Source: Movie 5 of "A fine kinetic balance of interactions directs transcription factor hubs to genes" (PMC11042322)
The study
The authors use live light-sheet imaging, single-molecule tracking and genomics in early Drosophila embryos to study how the transcription factor Zelda gathers in local high-concentration spots in the nucleus, called hubs, and how these relate to target genes.

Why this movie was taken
It compares normal and mutant Zelda in living embryos in interphase of nuclear cycle 14, before cellularization. Left: mNeonGreen-ZLD (wild-type Zelda). Right: mNeonGreen-ZF5, in which two zinc-binding cysteines of the fifth zinc finger, part of the DNA-binding domain, are changed to serines; the label has no "/+", so this should be the homozygous mutant. Green is the tagged Zelda protein in both panels; the large round bodies are nuclei. Lattice light-sheet volumes (planes 0.3 µm apart, 18.9 µm deep) were taken about every 5.5 s. The printed clock runs from 0 to about 18 min 20 s. Scale bars 2 µm. How the volume is projected for display is not stated.

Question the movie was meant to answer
How is Zelda distributed within nuclei over time, and does this differ between the wild-type and mutant protein?

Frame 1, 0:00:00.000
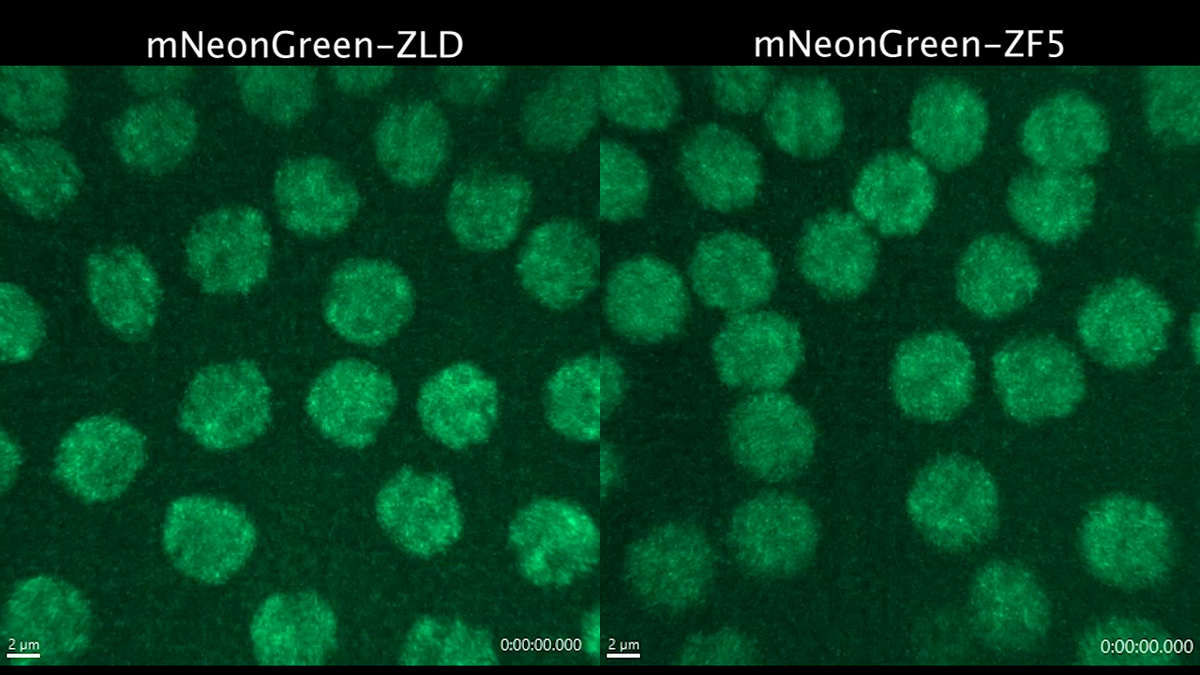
These nuclei share one cytoplasm beneath the surface of the fly embryo, with no membranes yet between them, and are in interphase of cycle 14, when the zygotic genome takes over from maternal supplies. Zelda, made from maternal mRNA, helps drive that takeover: it is known from other work to bind its DNA motifs even in nucleosomal chromatin, open enhancers and help other factors such as Bicoid bind. Individual molecules generally stay bound for only seconds, yet Zelda concentrates locally in hubs. The ZF5 mutant loses two zinc-holding cysteines, so its fifth finger should misfold and weaken sequence-specific binding. The comparison asks how much of Zelda's nuclear pattern depends on that contact with DNA.

At the start, both proteins are strongly concentrated in round nuclei about 5 µm across, well above the cytoplasm, so the mutation spares nuclear import or retention. Wild-type Zelda is already uneven, with bright grains and patches separated by dimmer regions that probably hold less bound Zelda. ZF5 looks somewhat smoother in many nuclei, but the close-up still shows small bright spots and dim areas, so the mutant is not uniformly dispersed. One time point cannot tell lasting hubs from passing fluctuations or noise, and brightness also varies between nuclei within each embryo.

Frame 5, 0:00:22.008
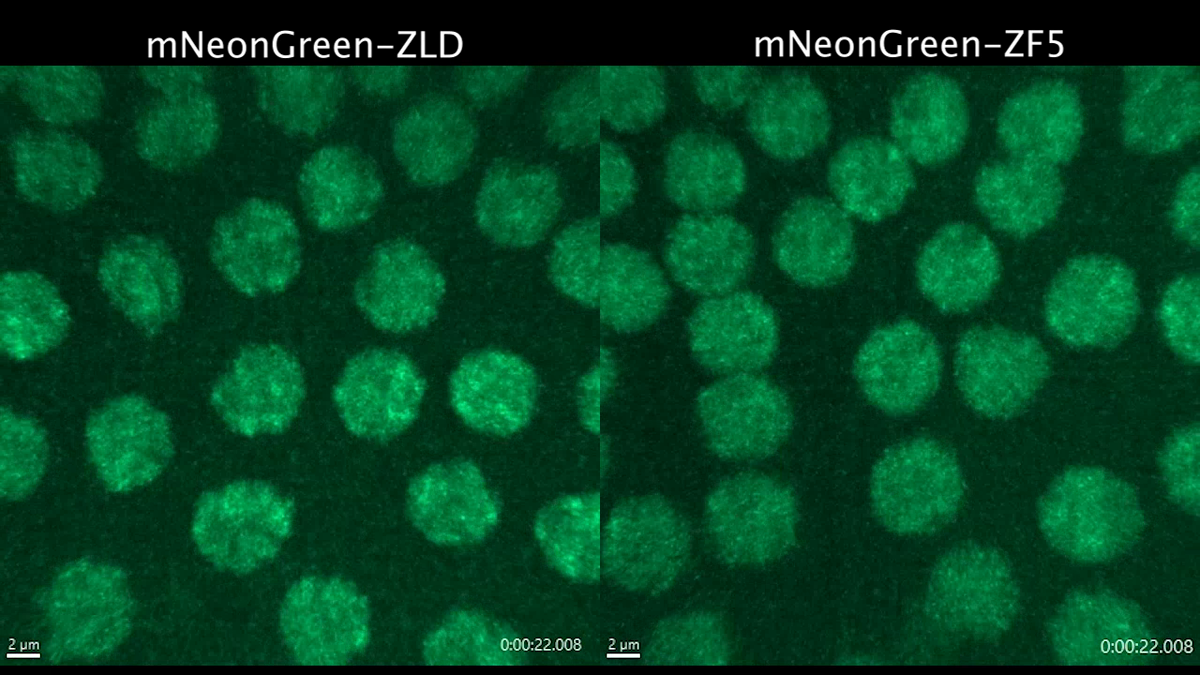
In both embryos the nuclei are carried along by their shared cytoplasm. Neighbours move together by roughly 1-2 µm and keep their arrangement, but not all by the same amount. Uneven travel suggests cytoplasmic or cortical flow, as occurs early in cycle 14, more than drift of the whole embryo, which could still contribute. Several wild-type nuclei also look slightly larger and rounder, perhaps swelling after mitosis, though a shift in depth could do the same.

Zelda stays nuclear, but its internal pattern rearranges within seconds. Wild-type nuclei keep bright patches beside dim regions, yet the patches do not hold their places. ZF5 nuclei also form local bright patches, some gone by the next time point, and many now look finer-grained and more even. This fits rapid exchange of Zelda, with weaker DNA contact probably making accumulations less pronounced. Nuclear movement or rotation and noise could also reshuffle the pattern, so hub lifetime cannot be read here.

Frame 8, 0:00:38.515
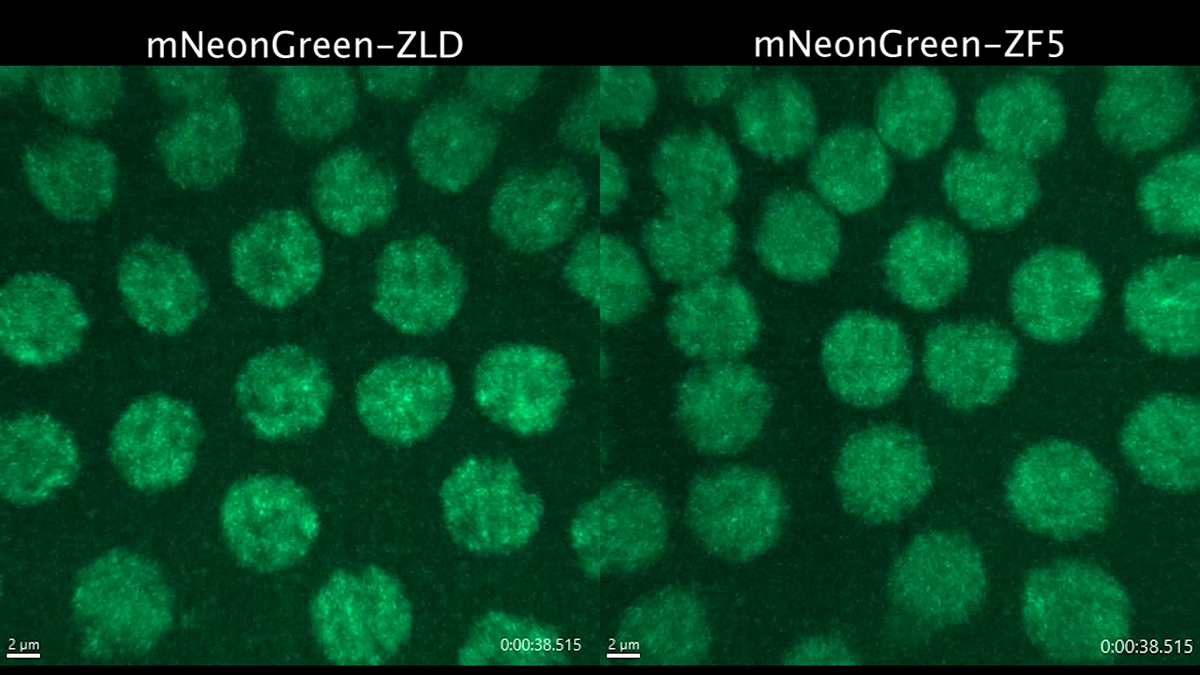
The nuclei keep flowing with the shared cytoplasm, and the flow is uneven within each embryo. Wild-type nuclei travel about 0.5-2.5 µm in 16 s. In the ZF5 embryo, nuclei on one side of the field lag while the others catch up, so some crowd together and two in the lagging row now overlap. With no membranes between them, overlap more likely means different depths in the projection than fusion. Several nuclei in both embryos again look slightly larger, which modestly supports swelling after mitosis.

Wild-type Zelda stays coarsely patchy in most nuclei: patches shift at each time point, but the contrast between dense and sparse regions persists. ZF5 is finer-grained, though not featureless. One mutant nucleus shows a bright patch near its edge that fades within about 5 s, and its neighbour then shows a bright streak. So ZF5 can still accumulate briefly, probably through residual DNA contact or protein-protein interactions, although nuclear rotation could also move such patches.

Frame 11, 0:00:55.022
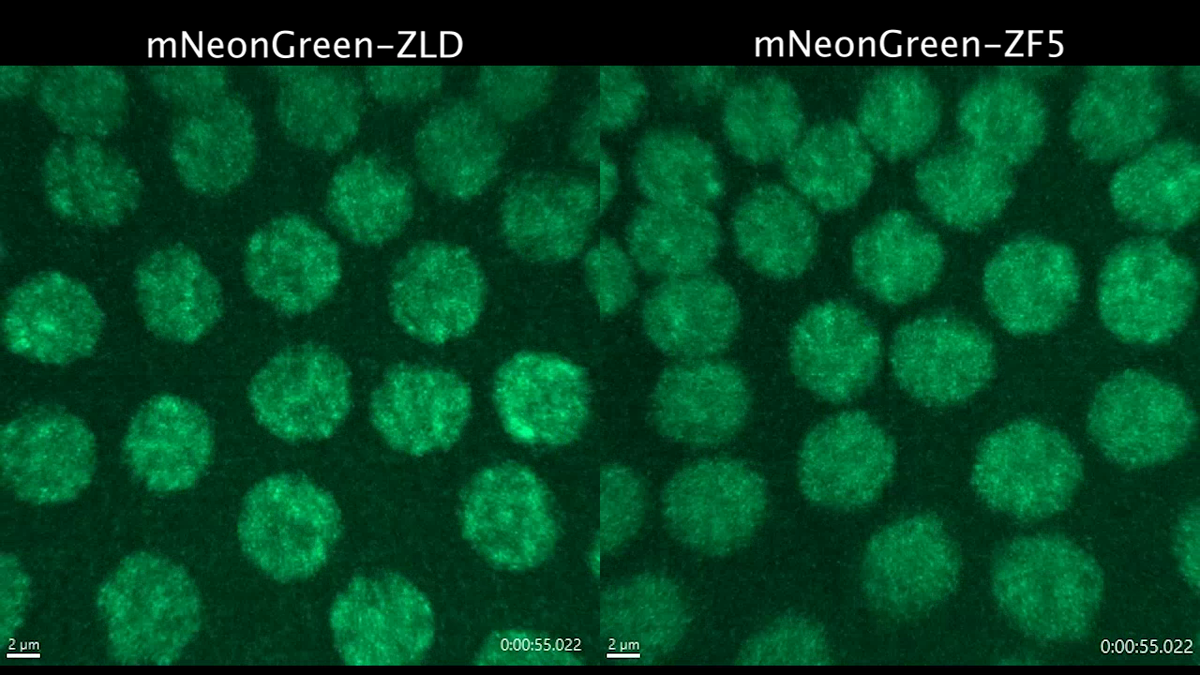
The wild-type nuclei ride the shared cytoplasm fairly evenly, each moving about 1-1.5 µm in 16 s. In the ZF5 embryo flow remains uneven, from about 1 µm in the lagging rows to over 2 µm elsewhere. The lagging pair still overlaps, and a second pair nearby now overlaps too. Both pairs keep distinct outlines, supporting different depths over fusion. A few nuclei in each embryo look slightly larger, consistent with continued swelling.

Total nuclear Zelda does not visibly change; only its arrangement does. Wild-type nuclei keep clumps and dim gaps at every time point, and one remains notably bright and patchy, with a dense patch at its edge now. ZF5 nuclei are again smoother on average, but several in the close-up gain brief streaks or patches, so the difference is one of degree. This is what weaker DNA contact would give if residual binding or protein-protein contacts still gather some mutant protein. One very bright point in a ZF5 nucleus lasts a single time point, too brief to call a hub.

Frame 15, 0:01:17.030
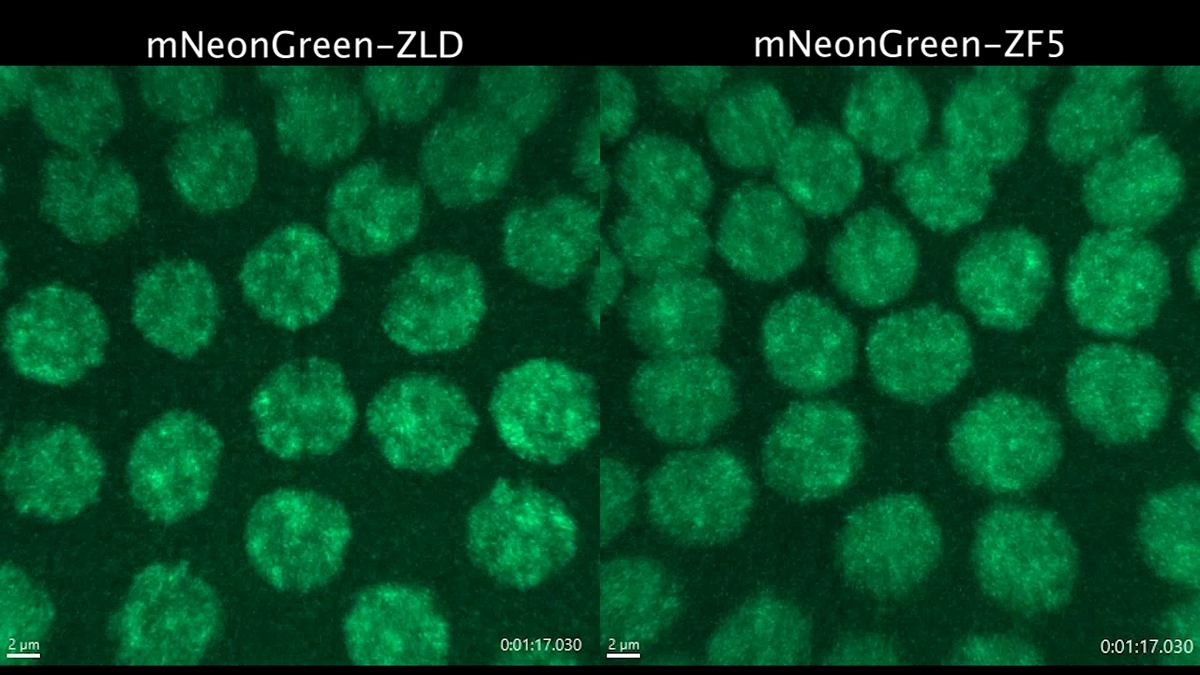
The cytoplasmic flow carrying the nuclei is slowing, and in the wild-type embryo it is also turning: those nuclei now travel almost at right angles to their earlier course, while ZF5 nuclei still hold theirs. Wild-type nuclei move about 0.7-1.3 µm in 22 s and ZF5 nuclei about 1-2 µm, no farther than they went in the previous 16 s. After each syncytial mitosis, fly nuclei are known to move together toward the poles and then partly back (PMC8641897), so a turn would fit early cycle 14. The lagging ZF5 rows still trail, so their neighbours keep closing in. Nuclei in both embryos keep widening, to about 6 µm.

Within the nuclei, wild-type Zelda keeps reforming into dense clumps separated by sparse regions, as expected if binding is concentrated in parts of the genome while molecules exchange. ZF5 stays finer-grained, but some of its accumulations are less brief than I suggested: one nucleus shows a patch near the same edge at four successive time points, about 16 s. Other mutant patches come and go within 5-10 s. Individual molecules probably turn over within a lasting patch, held locally by residual DNA contact or protein partners. Without tracking that patch in depth, I cannot tell one persistent accumulation from several forming in the same region.

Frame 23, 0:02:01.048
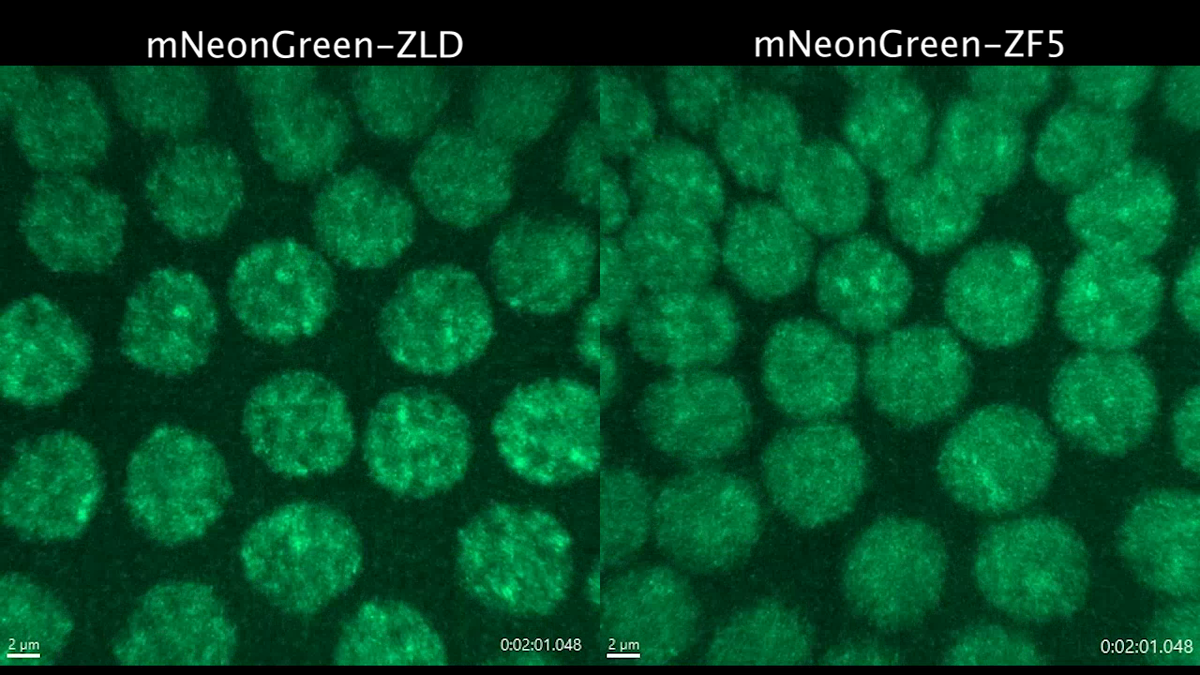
The shared flow is turning round rather than simply fading. Nuclei in both embryos slow to about 2 µm per minute or less around 1:25-1:45, and ZF5 nuclei then start back the way they came. Wild-type nuclei also begin to lose ground along their first course while still drifting sideways. The small net travel (about 1-1.5 µm and 0.8-1.7 µm) therefore hides an outward and a return leg in the mutant. This fits the known yo-yo movement, in which nuclei move toward the poles after mitosis and then back (PMC8641897), although the direction of the pole is not marked here. Nuclei keep their neighbours and keep widening, to about 6.4-6.5 µm, consistent with post-mitotic swelling.

Wild-type Zelda now forms sharper small foci in several nuclei, set against dim gaps. The foci still change within seconds: one nucleus gains a dense patch at its edge, loses it, then regains one about 20 s later. Its brightest neighbour stays coarsely clumped at every time point. Such behaviour would fit repeated gathering of exchanging molecules around preferred chromatin, but rotation could also bring different regions into view.

Most ZF5 nuclei remain smoother, yet one ends with several distinct bright patches. The mutation therefore appears to reduce accumulation without abolishing it; whether these patches sit on target genes cannot be seen without a locus marker.

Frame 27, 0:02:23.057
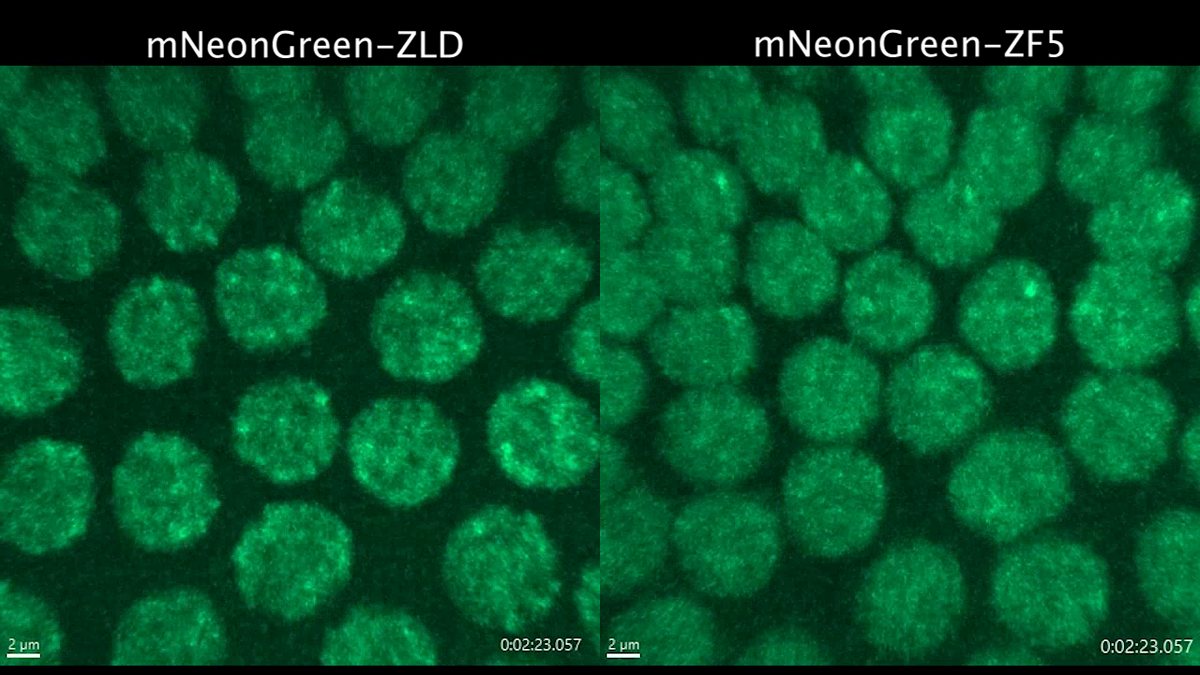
The flow in the ZF5 embryo now runs opposite to its starting direction. Mutant nuclei move about 1-2 µm in 22 s on this return leg, almost as fast as on the way out (about 4.5 against 5 µm per minute), while wild-type nuclei move about 0.5-1 µm. The slowing before it was thus a turning point, as expected from the yo-yo movement of nuclei that follows syncytial mitoses. Neighbours stay together.

Wild-type Zelda remains coarsely clumped. One nucleus shows a dense patch near the same edge at most time points, weak only briefly, as exchanging molecules regathering on favoured chromatin would produce.

ZF5 accumulations are fewer and come and go. The nucleus with several patches loses them within about 5 s and later shows one weaker patch. Its neighbour's edge patch disappears, then streaks appear, and finally a compact bright focus forms near that edge again. Residual DNA binding or protein partners could probably regather mutant protein there, but a different region rotating into view cannot be excluded, and the final focus has only one time point so far.

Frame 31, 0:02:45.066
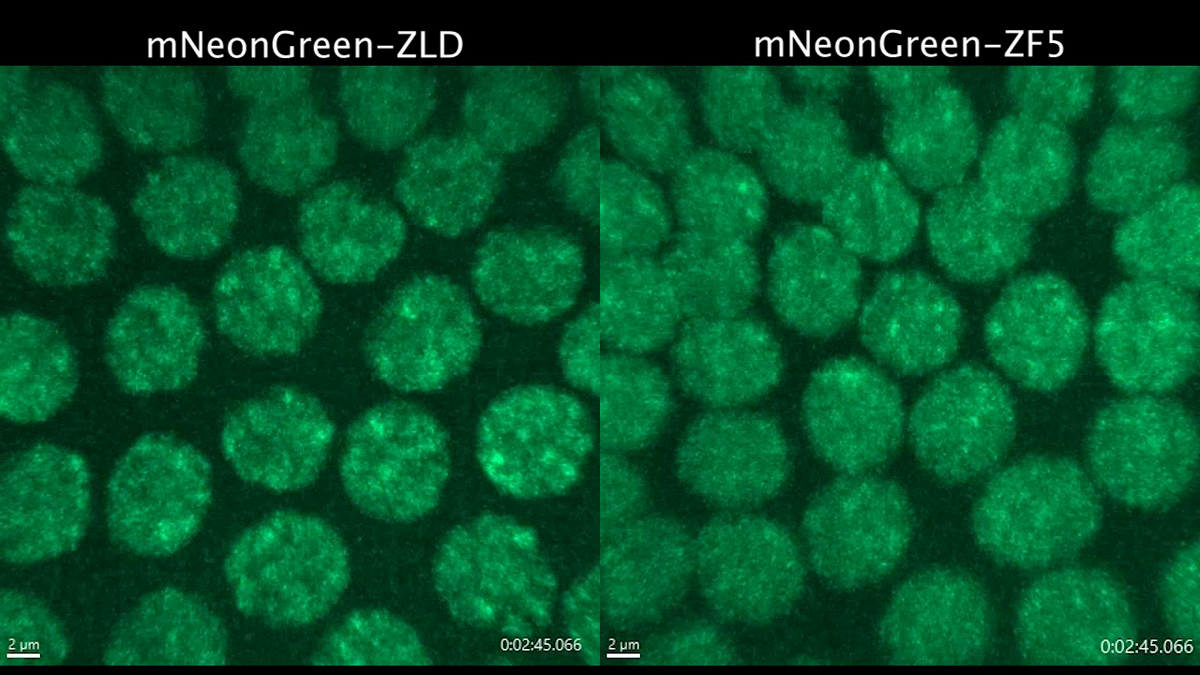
The return flow in the ZF5 embryo gathers pace, carrying most nuclei about 1.4-2.3 µm together, while wild-type nuclei barely drift (about 0.2-0.8 µm). Some mutant nuclei look slightly larger, consistent with continued swelling or a change in depth.

The compact ZF5 focus was gone at the next time point, about 5 s later, so it was not a stable hub. That nucleus later shows weaker edge patches in other places. Its neighbour is more informative: mutant protein gathers on the same side at alternate time points, fading between them. Another nucleus keeps a patch near one edge at most time points over 22 s. Mutant protein probably regathers at favoured sites through residual DNA binding or protein partners, although movement in depth could mimic this.

Wild-type Zelda remains clumped in more nuclei at once, and the brightest nucleus now shows many foci separated by dim gaps. The mutation still seems to weaken accumulation, as reduced retention on DNA would, rather than abolish it.

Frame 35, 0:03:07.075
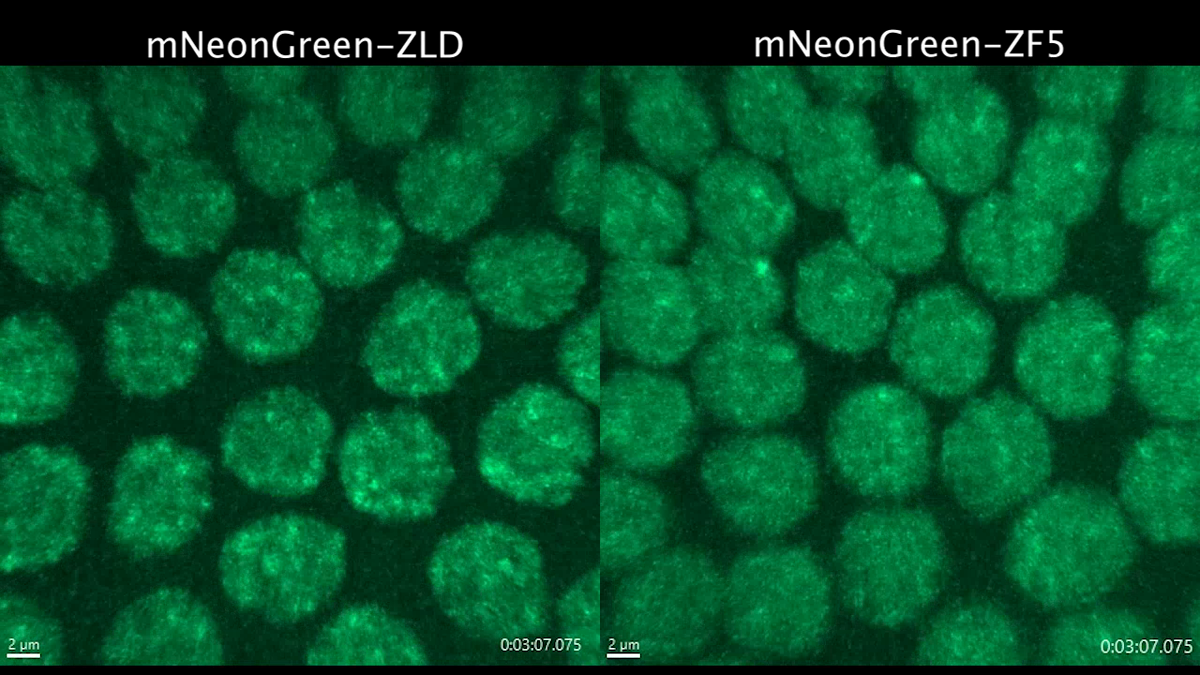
The cytoplasmic flow in the ZF5 embryo strengthens further, carrying most nuclei about 2-3 µm in 22 s while the lagging rows manage 1-2 µm. Wild-type nuclei are almost parked (under about 0.5 µm). With one embryo of each, this more likely reflects differences in timing or region than the mutation. Nuclei in both are now roughly 6-7 µm across, up from my initial estimate of 5 µm, consistent with post-mitotic swelling.

Wild-type Zelda keeps rearranging in these nearly stationary nuclei, so sideways travel is not what reshuffles it. Exchange and chromatin motion probably are, though rotation remains possible.

ZF5 protein still gathers locally on a smoother background. One nucleus in the lagging rows keeps a patch along the same side throughout, moving with the nucleus, while another's bright edge pair appears and weakens within about 5 s. Two compact bright foci end the interval in other nuclei. Residual DNA binding or partner proteins could sustain the lasting patch.

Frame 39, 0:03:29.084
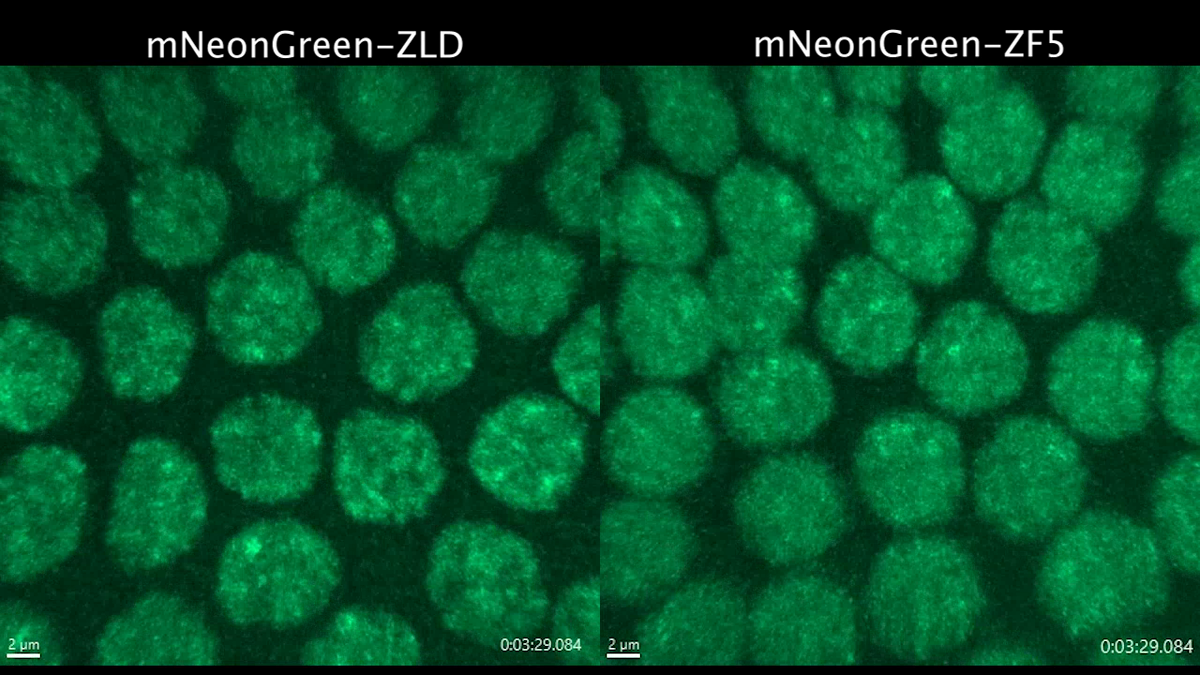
Mutant ZF5 shows its clearest evidence yet of lasting local accumulation. One of the two compact foci that ended the last interval remains at the same edge of its nucleus at all five time points, about 22 s, weakening and recovering while the nucleus travels about 1.7 µm. The other loses its compact form within about 5 s. A nearby nucleus starts smooth, then gathers mutant protein into an interior focus that lasts about 11 s and is fading by the end. Noise is unlikely to make such repeated signals. Residual DNA binding or partner proteins may hold ZF5 there while molecules exchange, but overlap in depth could contribute.

Wild-type Zelda still forms more clumps in more nuclei, with dim gaps between them; one nucleus ends with a compact bright focus, too new to call stable. So focus persistence alone may not separate the proteins; abundance and contrast still do.

The return flow carries ZF5 nuclei 1-2.6 µm and has brought them about level with their starting line along the main direction of travel, while wild-type nuclei drift under 1 µm.

